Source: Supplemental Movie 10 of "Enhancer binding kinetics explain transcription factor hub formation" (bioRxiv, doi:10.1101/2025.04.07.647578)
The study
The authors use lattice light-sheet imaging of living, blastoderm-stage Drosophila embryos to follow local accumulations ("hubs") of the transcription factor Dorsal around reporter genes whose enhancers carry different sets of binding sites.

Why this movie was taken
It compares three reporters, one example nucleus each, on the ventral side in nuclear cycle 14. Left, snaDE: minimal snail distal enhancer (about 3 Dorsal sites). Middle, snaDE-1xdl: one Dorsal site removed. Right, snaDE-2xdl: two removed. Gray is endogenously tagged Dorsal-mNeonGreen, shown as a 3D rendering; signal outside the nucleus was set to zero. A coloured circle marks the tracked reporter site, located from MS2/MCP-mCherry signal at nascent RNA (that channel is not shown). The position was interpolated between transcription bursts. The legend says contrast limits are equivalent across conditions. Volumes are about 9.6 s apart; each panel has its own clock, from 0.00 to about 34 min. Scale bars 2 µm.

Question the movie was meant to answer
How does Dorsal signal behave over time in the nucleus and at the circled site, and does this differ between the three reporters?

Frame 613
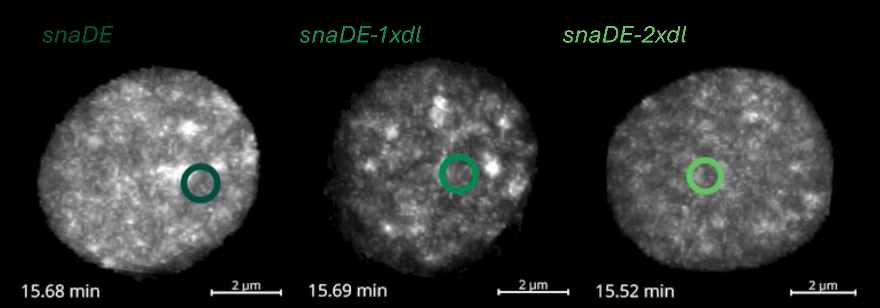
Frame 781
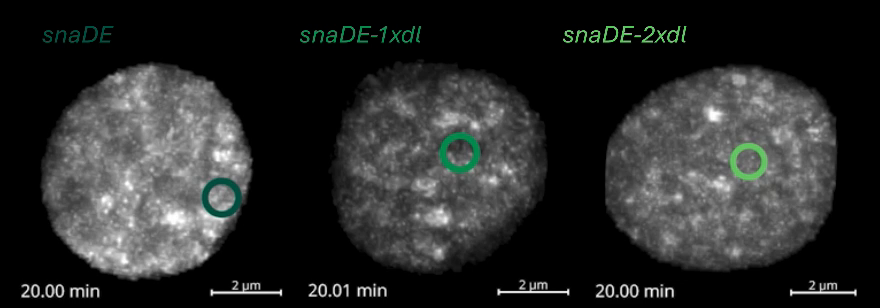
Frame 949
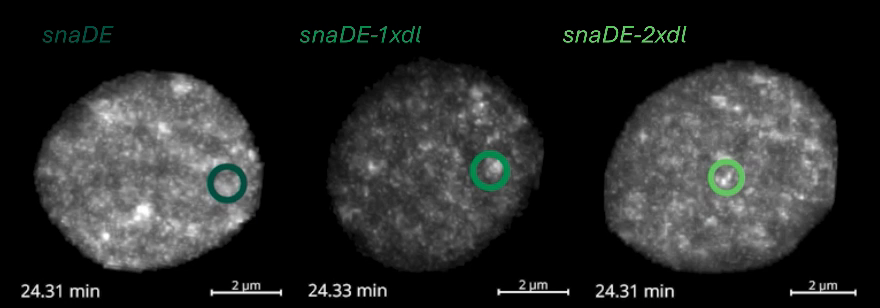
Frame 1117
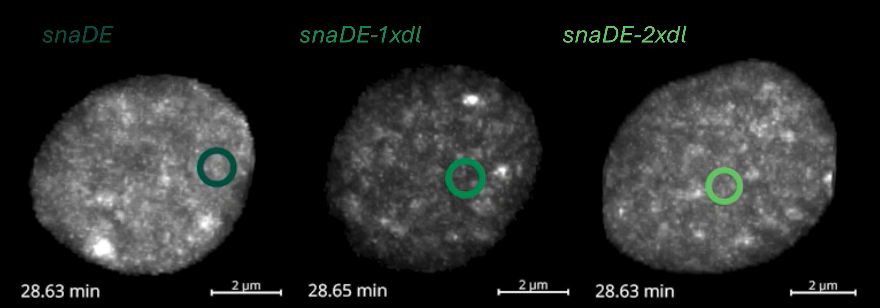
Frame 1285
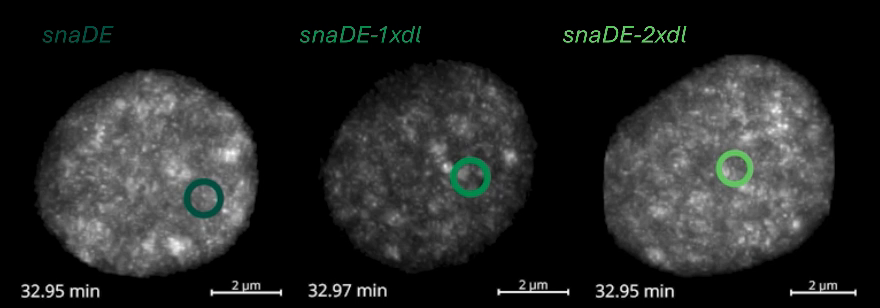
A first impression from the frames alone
Two unmarked Dorsal hubs and the reporter keep a recognisable three-point arrangement for about 18 minutes. Seen: an upper hub and a right-hand hub appear together, with the reporter below one and inside the other, at 15.69, 18.57, 19.53, 22.41, 23.37, 28.65, 29.29, 31.37 and 33.29 min. By eye they are roughly 2 µm apart each time, although single volumes lose one or both. Established: transcription factors in these embryos can bind for only seconds, so such an arrangement must be encoded by chromatin rather than by long-lived protein clusters. Inference: these may be fixed high-occupancy genomic addresses, possibly two unpaired copies of one endogenous target or two different targets. They refill far more reliably than the reporter does. The notes treated recurrence one hub at a time and did not describe a conserved arrangement.

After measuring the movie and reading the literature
Two unmarked Dorsal hubs outlast the marked reporter
In one fruit-fly nucleus, two bright unlabelled accumulations of the protein Dorsal stay in, or keep returning to, the same two regions for about 18 minutes, far more often than at the marked reporter, but a fixed triangle linking them to the reporter was not demonstrated.

Two tests that the original claim needs could not be run: 3D tracking after correcting nuclear rotation, and labelling of candidate genes. The test that could be run went against a fixed three-point arrangement. In projection the two hubs are 2.17 ± 0.32 µm apart, no steadier than when one track is shuffled in time. The same holds for the upper hub and reporter. Only the right hub and reporter, 0.80 µm apart, drift together slightly.

The hubs themselves are real. From 15.5 min, a path finder given no starting positions returned two paths scoring 3.56 and 3.35; the third scored 1.71, and shuffled, rotated volumes about 1.3. The right hub was bright in 85% of volumes, the upper in 81%, both in 67%, and the reporter in 15%, against about 30% for a path drawn through shuffled volumes. Fixed patches independently support the right hub. Both are present in 9 of 9 volumes the reader listed. At 22-24 min the upper position shifts among several foci, so it may not be one locus throughout.

Persistent unmarked hubs are common. At least one occurs in 9 of 9 ventral panels from four movies, though two clearly separate ones occur only here. A single lateral panel has weaker late paths but not weaker early ones, so I claim nothing about lateral nuclei.

What are they? The method lands on the marked gene in two of three snail-marked panels, within 0.6 µm in 82-85% of volumes; in both, another, unmarked path is stronger. The endogenous tag is paternal, so an untagged snail copy should be present. This favours site-rich endogenous targets, and the paper's long persistence at endogenous snail makes that expected. But the third snail panel matches poorly, endogenous sog is missed, and the non-target hb(v) reporter also lies near a strong path. Identity, chromatin anchoring and the two-copies idea remain inferences. The circle could also be displaced from the right hub, since positions are interpolated, although no offset common to the 2xdl panel exists.

The paper, in the figures I viewed (2, S3, S6) and passages I read, measures persistence only at MS2 spots. Recurring confined positions are known for Bicoid over 30 s. What is left as new is one nucleus in which two unmarked Dorsal hubs outlast the reporter: a new case of a known kind.

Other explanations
1. Chance linking of ordinary foci. Against: 1.25-1.38 in nulls versus 3.56 and 3.35. Under 5%.
2. A physically linked three-point assembly. Against: two of three distances vary no less than shuffled; for: right hub and reporter share slow drift. Not testable in 3D here. About 5-10%.
3. Right hub is really the reporter and the circle is displaced. For: mean offset 0.71 µm to the right, sometimes enters the ring; positions are interpolated and the authors warn of errors. Against: mean offset to the top path in 2xdl is about 0.03 µm, so no offset common to both panels. About 15% for this hub.
4. Long-lived protein body not on chromatin. For: no DNA label, no exchange measurement. Against: marked snail in 2 of 3 panels also carries a persistent path. About 15%.
5. Edge, rendering or saturation artefact. Against: edges eroded, rotation nulls keep radial position, two compact spots rather than a rim; saturation at most 0.5% in sampled volumes from about 9.6 min. Under 5%.
6. Different loci at the upper position before and after 22-24 min. For: angle jump and several foci. Against: one unbroken high-scoring path. About 35%; compatible with the best explanation.

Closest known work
Nearest opened: PMC13651869 (passages), the published version of the source. Same: persistent Dorsal hubs at snail, explained by binding sites. Left as new: following unmarked hubs and finding they outlast the marked reporter in one 1xdl nucleus.
PMC11691696 (opened, passages): Bicoid maxima recur in confined areas of radius 370 nm, on/off 2.4/1.6 s, over 30 s. Same kind of recurring position; other factor, far shorter.
PMC6307861 (opened, passages): Zelda and Bicoid bind for seconds; hubs visit hb transiently; apparent stable clusters may be time-averaged. Cautions the present reading; no unmarked addresses followed through nc14.
PMC11087053, PMC12965292 (search openings only): Mastermind hubs at Notch targets; persist after Notch withdrawal with rapid reformation (first), highly dynamic (second).
PMC6650246 (search opening only): svb enhancers on different chromosomes tend to colocalize.

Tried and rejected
Fixed triangle: two of three distances vary no less than shuffled. Coordinated occupancy of the two hubs: first tracker gave 0.37 joint against 0.39 expected, but its upper track failed after 24 min, so no conclusion. Circle offset shared between panels: not found. Two dominant hubs as a general rule: 1 of 9 ventral panels. Ventral-only persistence: not established, one lateral panel and its early score is not low. Recovery of every known target: failed for endogenous sog and weak for S9 sna.

